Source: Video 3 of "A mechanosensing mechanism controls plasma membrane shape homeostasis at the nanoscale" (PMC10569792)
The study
The authors grow fibroblasts on a fibronectin-coated elastic PDMS membrane, stretch it by 5% equally in all directions using vacuum, then let it return to its initial shape, which compresses the cells. They film the plasma membrane and selected proteins to ask how cells deal with such deformations.

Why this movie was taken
It follows ezrin, a protein that links the plasma membrane to the actin cortex, alongside a membrane marker in one normal human dermal fibroblast. Top row: mCherry-membrane (grey; magenta in merge), a palmitoylated plasma membrane marker. Middle row: mEmerald-Ezrin (grey; green in merge). Bottom row: merge. Left: whole cell; right: magnification of the red box. Live widefield fluorescence, 60x water-dipping objective, one image every 3 s: relaxed, then 3 min of stretch, then 3 min after release. The phase is printed top left; the clock runs from 00:00 to 09:00 min. Refocusing after release takes about 5-10 s. Scale bar 20 µm (left panels).

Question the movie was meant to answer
Do the membrane and ezrin signals change during stretch and after release, and if so where, when, and how do the two compare in time?

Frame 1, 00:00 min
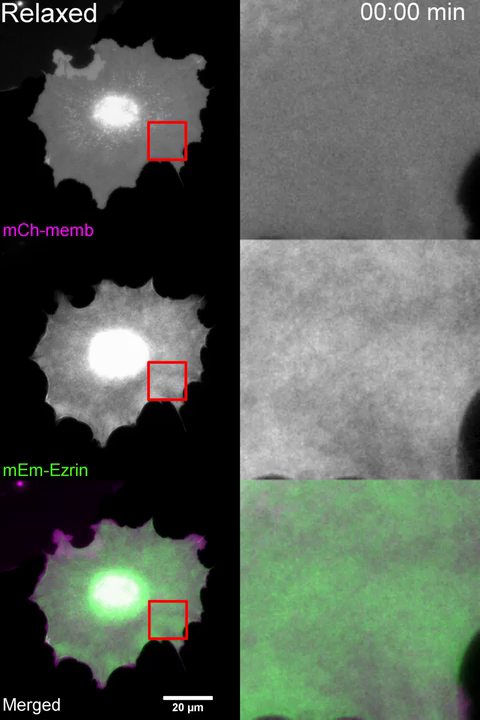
This fibroblast is held between its fibronectin adhesions and its own contractile actin. Its edge arcs inward between pointed, probably adhesive corners, the usual outline of a cell pulling on a few anchored sites. The palmitoylated mCherry marker reports the plasma membrane, plus internal membranes: the bright area by the nucleus and the puncta radiating from it are probably Golgi and endosomal vesicles. Ezrin in its open, phosphorylated form is known to bind PIP2 and membrane proteins at one end and F-actin at the other, while closed ezrin stays in the cytosol. The strong central ezrin signal therefore need not mean more linkage, since widefield light sums the thick cell body there.

Stretching the substrate should draw on the cell's membrane reserves, and release should leave excess membrane over a smaller footprint. The test is whether that excess gathers locally, and whether ezrin arrives with it or later to re-attach it to cortex.

At rest, the membrane in the magnified lamella is nearly even, with no resolvable folds or bright spots. Ezrin is mottled in broad, soft patches without discrete puncta, probably reflecting cortical actin density or cell thickness. A few peripheral flaps are membrane-rich but ezrin-poor, so the two signals are already separable before any deformation.

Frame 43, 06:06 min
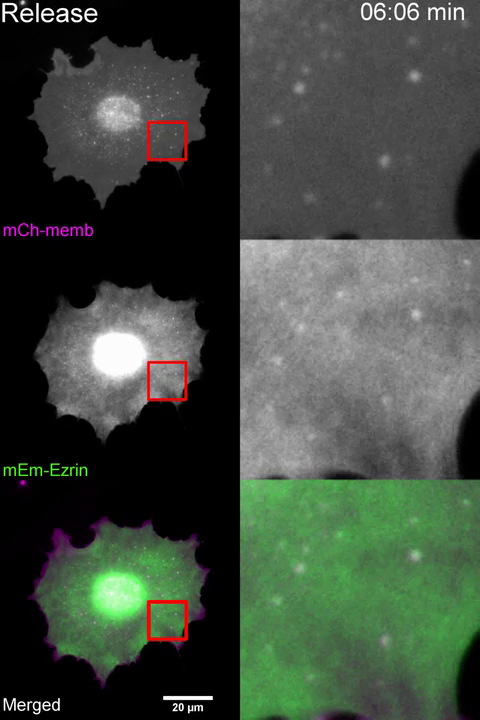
The fibroblast has been stretched and released, and its surplus membrane is now stored in discrete spots across the lamella. The three stretched images show no puncta in the magnified lamella in either channel. The mCherry-membrane signal dimmed, but it also dimmed near the nucleus and did not recover on release, so it cannot be read as membrane dilution.

By the first image after release at 06:00, the footprint had shrunk about 6% in area, to about 3% below rest, and some 22 membrane spots dotted the magnified lamella. Being there in the first image favours passive buckling of excess membrane over vesicle traffic. Earlier work on stretched and released fibroblasts found similar 0.5–1 µm reservoirs, formed passively on both the lower and upper cell surfaces (PMC4490354); widefield cannot show direction here.

Ezrin was faint at most of these sites at 06:00, although one small upper site already carried clear ezrin. Six seconds later it marks about half of the 14 or so membrane spots still detectable, while several weak ones have faded without it. Ezrin therefore seems to lag the membrane at most sites, probably joining the bent membrane and reconnecting it to actin. Refocusing could contribute, since ezrin's fine texture sharpens only at 06:06, but the brightest lower punctum remains ezrin-poor, suggesting recruitment varies between sites.

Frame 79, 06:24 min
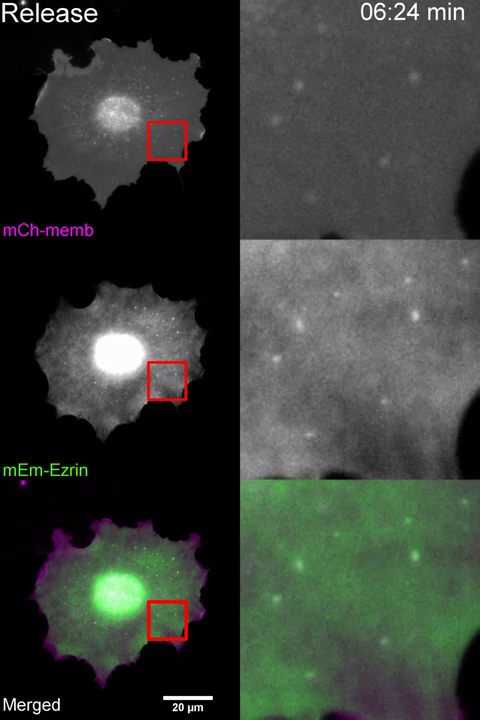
The fibroblast is flattening its membrane folds while ezrin builds up at the longer-lived ones. Over these 18 s the strongest mCherry-membrane puncta fade in place to about half, whereas ezrin strengthens at most of the sites that still have membrane, so the merged spots become ezrin-dominated. The diffuse lamellar membrane drops only about 4%, so bleaching alone cannot explain the loss, and the ezrin spots gain even though the surrounding ezrin dims by about 17%.

Only about 8 of the 22 initial folds recruit lasting, detectable ezrin. Many small ones flatten without it, so ezrin is probably not needed to resolve every fold. Where it comes, it is probably bound to newly assembled cortical actin that helps flatten the fold, although actin is not imaged. Endocytosis in place is not excluded. Recruitment remains uneven: the lower, previously ezrin-poor punctum gains only a modest spot, and one upper ezrin spot weakens.

The cell edge also responds. The outline has regained about 2.5% of its area since 06:00, mostly by 06:15, which could take up some surplus membrane. Membrane-rich ruffles brighten at several corners, clearest on the side of the nucleus opposite the magnified lamella. Ezrin lags behind there: in the outer 1–2 µm its ratio to membrane, relative to the interior, falls from about 0.8 in stretch to 0.5. Uniform bleaching cannot do that, though a thin edge could lose signal faster.

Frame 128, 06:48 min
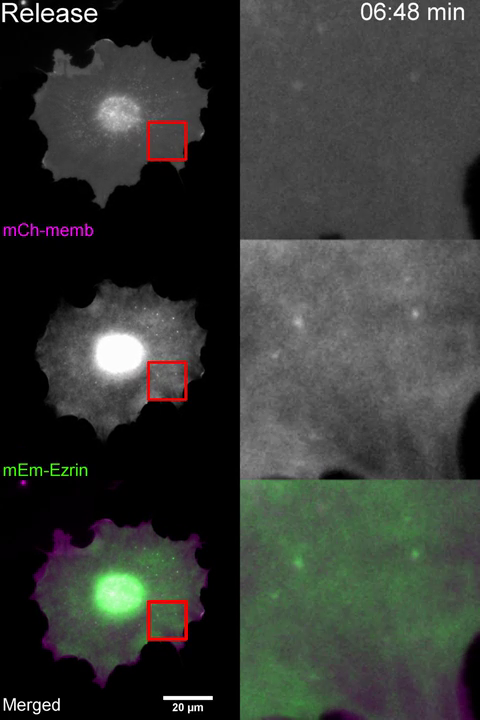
The fibroblast is now dismantling most ezrin-rich patches as the last membrane folds flatten. mCherry-membrane puncta keep fading in place until only a few faint traces remain. Ezrin declines at different times in different sites: the smallest upper spot goes within about 12 s, the lower ones sink into the lamellar background, and the strong right-hand site weakens slowly. The strong left-hand site still gains ezrin until about 06:36, although its membrane has been shrinking throughout, and only then falls.

Ezrin therefore both peaks and leaves later than the bulk of the excess membrane. Its recruitment looks transient, as expected if it releases once curvature is lost and local actin disassembles, although neither curvature nor actin is measured here. The site-by-site timing argues against bleaching or defocus as the main cause. Larger folds probably take longer to resolve, which would explain the survivors.

The concave edge beside the magnified lamella pushes out by roughly 0.5–0.9 µm, mainly from 06:36 to 06:48, with a membrane-rich, ezrin-poor rim that ezrin does not follow. This is probably a lamellipodium or ruffle. The footprint of the whole cell stays the same, so net spreading is unlikely to explain this later flattening.

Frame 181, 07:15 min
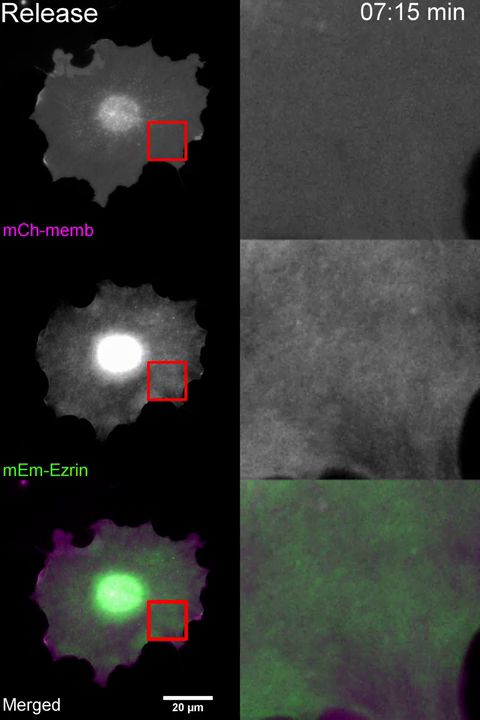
The fibroblast has now nearly completed its lamellar recovery: the membrane folds in the magnified lamella are flat within detection, and ezrin has almost finished leaving their sites. The last faint mCherry-membrane traces are lost by about 07:03 at the left surviving site and 07:09 at the right one. Ezrin remains longer at both, fading in place rather than moving away: the left patch is barely detectable at 07:15 and the right one is still visible. Across the whole cell, most ezrin puncta in the upper lamella also fade.

This extends the late-in, late-out order to the strongest sites. Ezrin probably unbinds as local actin turns over, returning to the cytosol or general cortex, though the movie cannot trace where it goes. One ezrin-poor membrane spot near the top of the magnified lamella has kept the same strength since 06:24, so it is probably a vesicle or other internal membrane rather than a leftover fold.

At the edge, the protrusion beside the magnified lamella partly withdraws, by up to about 0.5 µm at its lower end. On the opposite side of the cell, ezrin now starts to fill the ruffle whose membrane brightened by 06:24. Membrane again comes first and ezrin later, here by more than half a minute.

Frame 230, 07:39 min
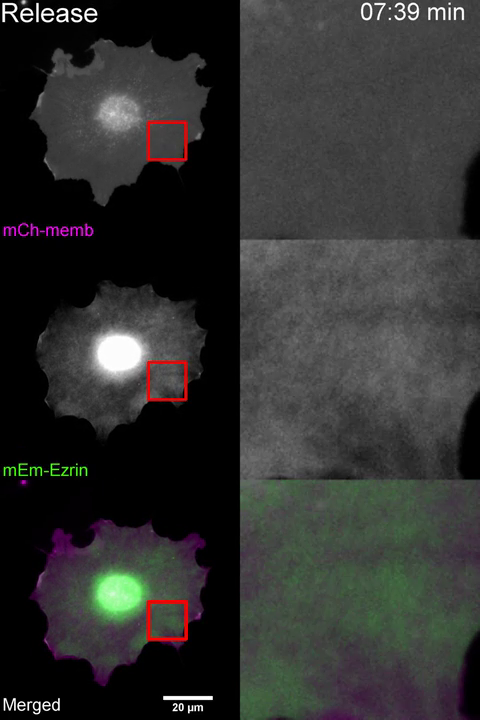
The fibroblast has now cleared the last ezrin-rich remodelling site in the magnified lamella, while ezrin gathers at an active ruffle elsewhere. The surviving right-hand ezrin punctum stays in place through 07:24, is barely detectable at 07:27 to 07:33 and merges with the background by 07:36, roughly 25 s after its membrane signal was lost. The lamellar response to release has therefore lasted about 95 s here, with ezrin outlasting the membrane excess to the end. Ezrin's final loss probably reflects unbinding as local cortical actin turns over.

Ezrin in the lamella is back to broad, soft patches like those at rest. These patches shift slowly, probably through ordinary changes in cortex density or lamella thickness. The ezrin-poor membrane spot near the top keeps its strength and place, which fits a stable internal membrane better than a fold.

On the opposite side of the cell, ezrin rises from below the interior level to about equal it along the membrane-rich ruffle, forming a distinct line just inside the edge. Ezrin is probably linking this membrane to its new cortex. The cell outline barely changes, so no obvious spreading accompanies this step.

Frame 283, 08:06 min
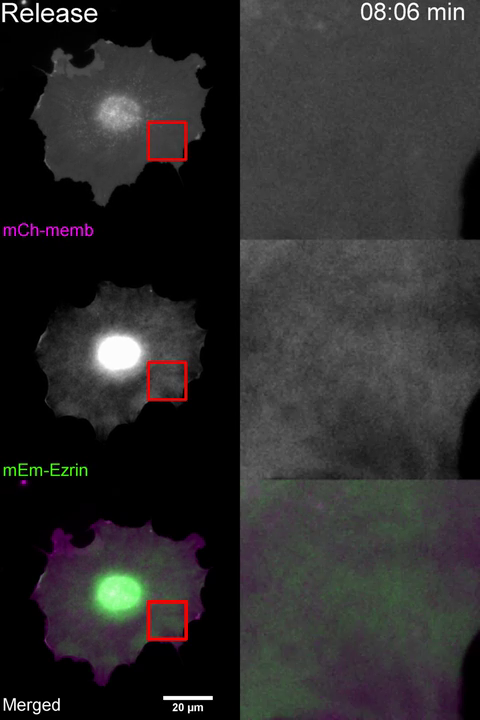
The fibroblast has settled into a quiet state across the magnified lamella. For this half minute it forms no new membrane folds and no ezrin puncta there, and the cleared sites stay clear. The release response therefore looks like a single transient: once the surplus membrane has been absorbed, ezrin is not recruited there again.

Ezrin remains in broad, soft patches, with an ezrin-poor zone persisting near the lower margin of the magnified lamella. The patches blur and shift slightly, probably through ordinary cortical turnover or small changes in thickness. Ezrin dims diffusely by about 14%, part of a steady decline through this rapid imaging, so bleaching is the likelier cause and it is not evidence of further unbinding. The membrane spot near the top persists without ezrin, probably a vesicle or other internal membrane.

The edge is less quiet. The concave edge beside the lamella draws back by about 0.2 µm at most. On the opposite side of the cell the ruffle's membrane excess begins to fade while ezrin there climbs slightly above the interior level, again making ezrin the later signal. The overall footprint does not change, so there is no obvious spreading.

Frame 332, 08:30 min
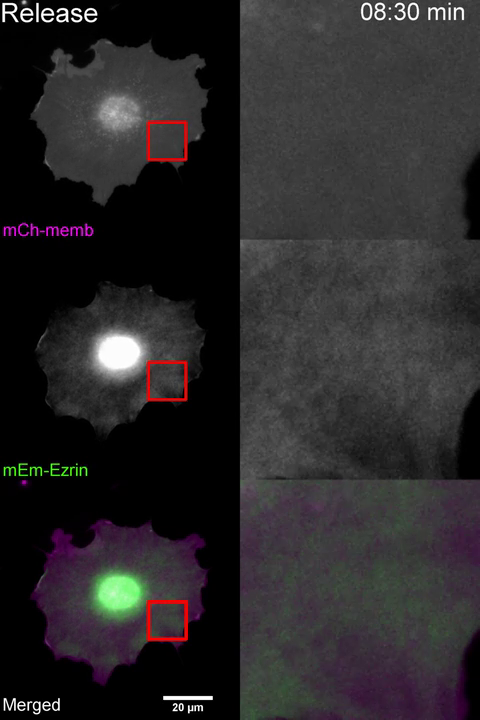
The fibroblast stays quiet across its lamella but makes a small protrusion at the concave edge beside the magnified area. From about 08:12 the membrane front there becomes scalloped and, low on the edge, advances about 0.6 µm, peaking at 08:21–08:24. By 08:30 that part is already drawing back while the membrane just above it has moved out, so the bulge seems to travel along the edge. Ezrin does not follow, leaving a thin membrane-rich, ezrin-poor rim. This is probably a small lamellipodium or ruffle driven by actin polymerisation, where weak membrane-to-cortex linkage would let membrane move forward. In other cells, a local drop in membrane-proximal actin or ezrin precedes protrusion and forced ezrin attachment stalls it (reviewed in PMC11378911), but actin and attachment are not measured here. Because it starts more than 30 s after the last ezrin site cleared, this protrusion cannot explain the earlier flattening.

On the opposite side of the cell, ezrin stays as a bright line although the ruffle's membrane has largely fallen back, so not every edge is ezrin-poor.

Inside the lamella, no folds or ezrin puncta return. Ezrin keeps its broad patches and ezrin-poor lower zone, and its diffuse dimming may be bleaching. The membrane spot near the top remains without ezrin, again suggesting that ezrin does not mark every membrane structure.

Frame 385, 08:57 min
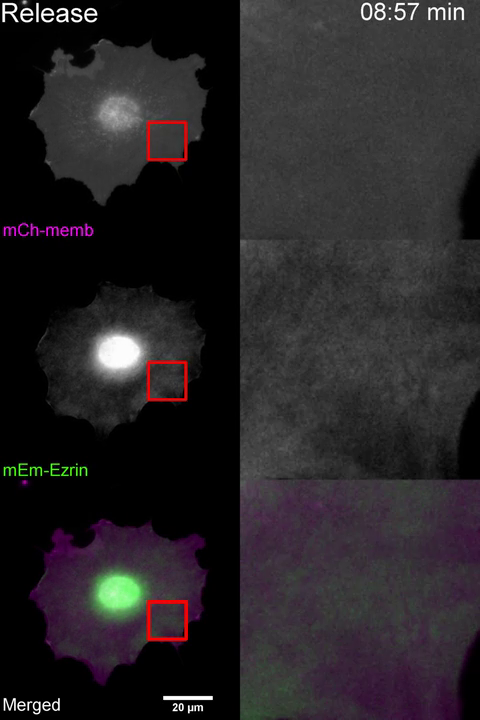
The fibroblast has withdrawn the small protrusion beside the magnified lamella. At 08:30 the membrane front was scalloped and lay ahead of ezrin, but by 08:57 its lower part is smooth and has drawn back by up to about half a micrometre. The membrane-rich, ezrin-poor rim there is largely gone, while the ezrin boundary barely moves. The upper end of the same edge moves out by about 0.2–0.3 µm meanwhile. The protrusion was therefore a brief edge fluctuation rather than sustained spreading. Probably its actin stopped growing or failed to gain firm adhesion, so retrograde flow and membrane tension pulled it back.

Inside the lamella, no folds or round ezrin puncta form, and the ezrin-poor membrane spot near the top is still in place, as expected of a stable internal membrane. From about 08:39 a few short, faint ezrin streaks appear near the concave edge without matching membrane. They are probably small cortical ribs, though noise in a dimming signal could exaggerate them. Ezrin has fallen diffusely to about a third of its level at release, probably mainly by bleaching.

Nearly three minutes after release, the lamella has shown one transient response: membrane excess appeared first, and ezrin mostly built up later and cleared later. That timing fits a role in reattaching or flattening membrane, but does not prove it.

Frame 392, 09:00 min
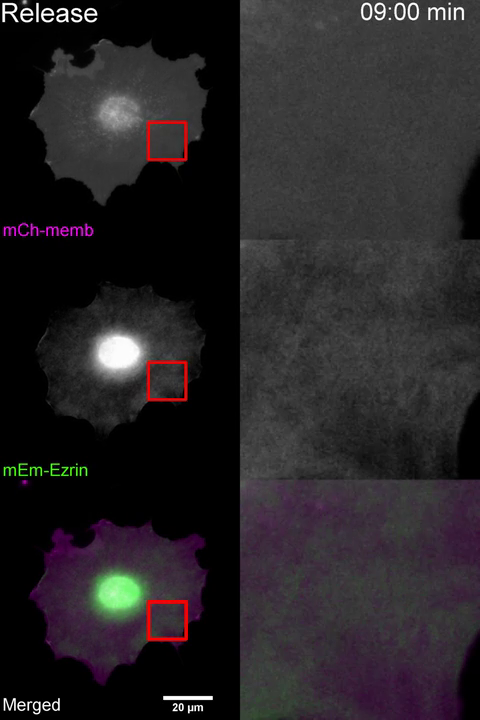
The fibroblast does not visibly change in this last 3 s step. The membrane in the magnified lamella stays even apart from the small stable spot near the top, and ezrin remains in broad, soft patches with its ezrin-poor zone near the lower margin. The faint ezrin streaks near the concave edge persist without becoming puncta, so they probably reflect cortical structure or noise in a dim signal. The concave edge also holds, so the withdrawn protrusion has not restarted. On the opposite side of the cell, a thin ezrin line still marks the former ruffle.

The cell therefore ends the three minutes after release with no detectable return of folds or ezrin-rich sites in the magnified lamella, having carried out most of its visible lamellar response in the first 95 s. A steady appearance does not mean the membrane and cortex are molecularly back to rest: membrane tension, actin and ezrin phosphorylation are not measured here, and ezrin's causal role would need a test such as blocking its actin binding.

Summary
The fibroblast holds its plasma membrane over an actin cortex, with ezrin able to link the two. At rest (00:00), the magnified lamella has even membrane and broad, soft ezrin patches. The three stretched images show no puncta there in either channel. Membrane signal dimmed without recovering on release, so it does not measure unfolding.

By the first image after release (06:00), the footprint had shrunk about 6% and surplus membrane had gathered into some 22 spots in the magnified lamella, probably by passive buckling. About 8 of them recruited lasting ezrin, mostly between 06:00 and 06:24, while the membrane spots faded in place; many small spots flattened without it. Ezrin then declined site by site, with one strong site peaking only at 06:36. The last membrane traces at the strongest sites went by about 07:03–07:09, the last ezrin by 07:36. Ezrin probably bound newly assembled cortical actin that helped flatten the folds, then let go, but actin was not imaged. No fold or ezrin punctum recurred in the lamella up to 09:00.

The edge responded too. The outline regained about 2.5% of its area, mostly by 06:15, and membrane-rich ruffles formed. Beside the magnified lamella, protrusions at 06:36–06:48 and 08:12–08:30 stayed ezrin-poor and withdrew. On the opposite side of the cell, ezrin entered a ruffle from about 07:00 and stayed as the membrane excess faded.

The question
Release changes both signals locally, while stretch produces no puncta. Membrane excess appears first, as lamellar spots by 06:00, brightest by 06:03. Ezrin peaks later, at 06:15–06:36 at the strongest sites, and falls to half about 30–55 s after the membrane does; it outlasts detectable membrane by roughly 15–25 s. At most ezrin-positive sites the order is therefore membrane first, ezrin later in both build-up and loss. At one small site ezrin was already clear in the first image after release, so its order there is unresolved.

The movie answers where, when and in what order clearly for this cell. The exact onset lag is only partly resolved, because refocusing takes 5–10 s and images come every 3 s. Diffuse ezrin falls to about a third over the three minutes after release, probably mainly by bleaching, so only changes relative to nearby lamella or cell interior are informative. Ezrin's causal role is untested.

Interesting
1. *Ezrin recruitment is uneven.* A bright lower membrane spot gained little ezrin, and about two thirds of the initial folds, mostly small, gained none that lasted. Fold size, lifetime, PIP2 or local cortex may set recruitment. In reconstituted membranes ezrin does not sense negative curvature by itself but is enriched there with I-BAR proteins (PMC6167055), so a curvature-sensing partner is one candidate. The unevenness is fairly certain, the cause is not. Test: correlate fold volume, a PIP2 sensor, an I-BAR protein and ezrin in many cells.

2. *Ezrin outlasts detectable membrane excess.* It may stay on residual actin after flattening, or folds may persist below detection. The delay is fairly certain at the two strongest sites. Test: image ezrin with an actin probe in TIRF or super-resolution, and compare phosphomimetic and actin-binding-deficient ezrin.

3. *Peripheral membrane loses ezrin on release, and one ruffle regains it.* In the outer 1–2 µm, ezrin relative to membrane and to the cell interior drops from about 0.8 to 0.5 within 12 s of release. Most edges stay low, but in one ruffle ezrin climbs to about the interior level, tens of seconds behind the membrane. Ezrin release could favour protrusion and its return could stabilise the edge. Uniform bleaching cannot explain this; refocusing or faster signal loss in thin edges might explain part of the drop. Confidence is moderate. Test: ratio imaging against unstretched controls, plus phospho-ezrin staining.

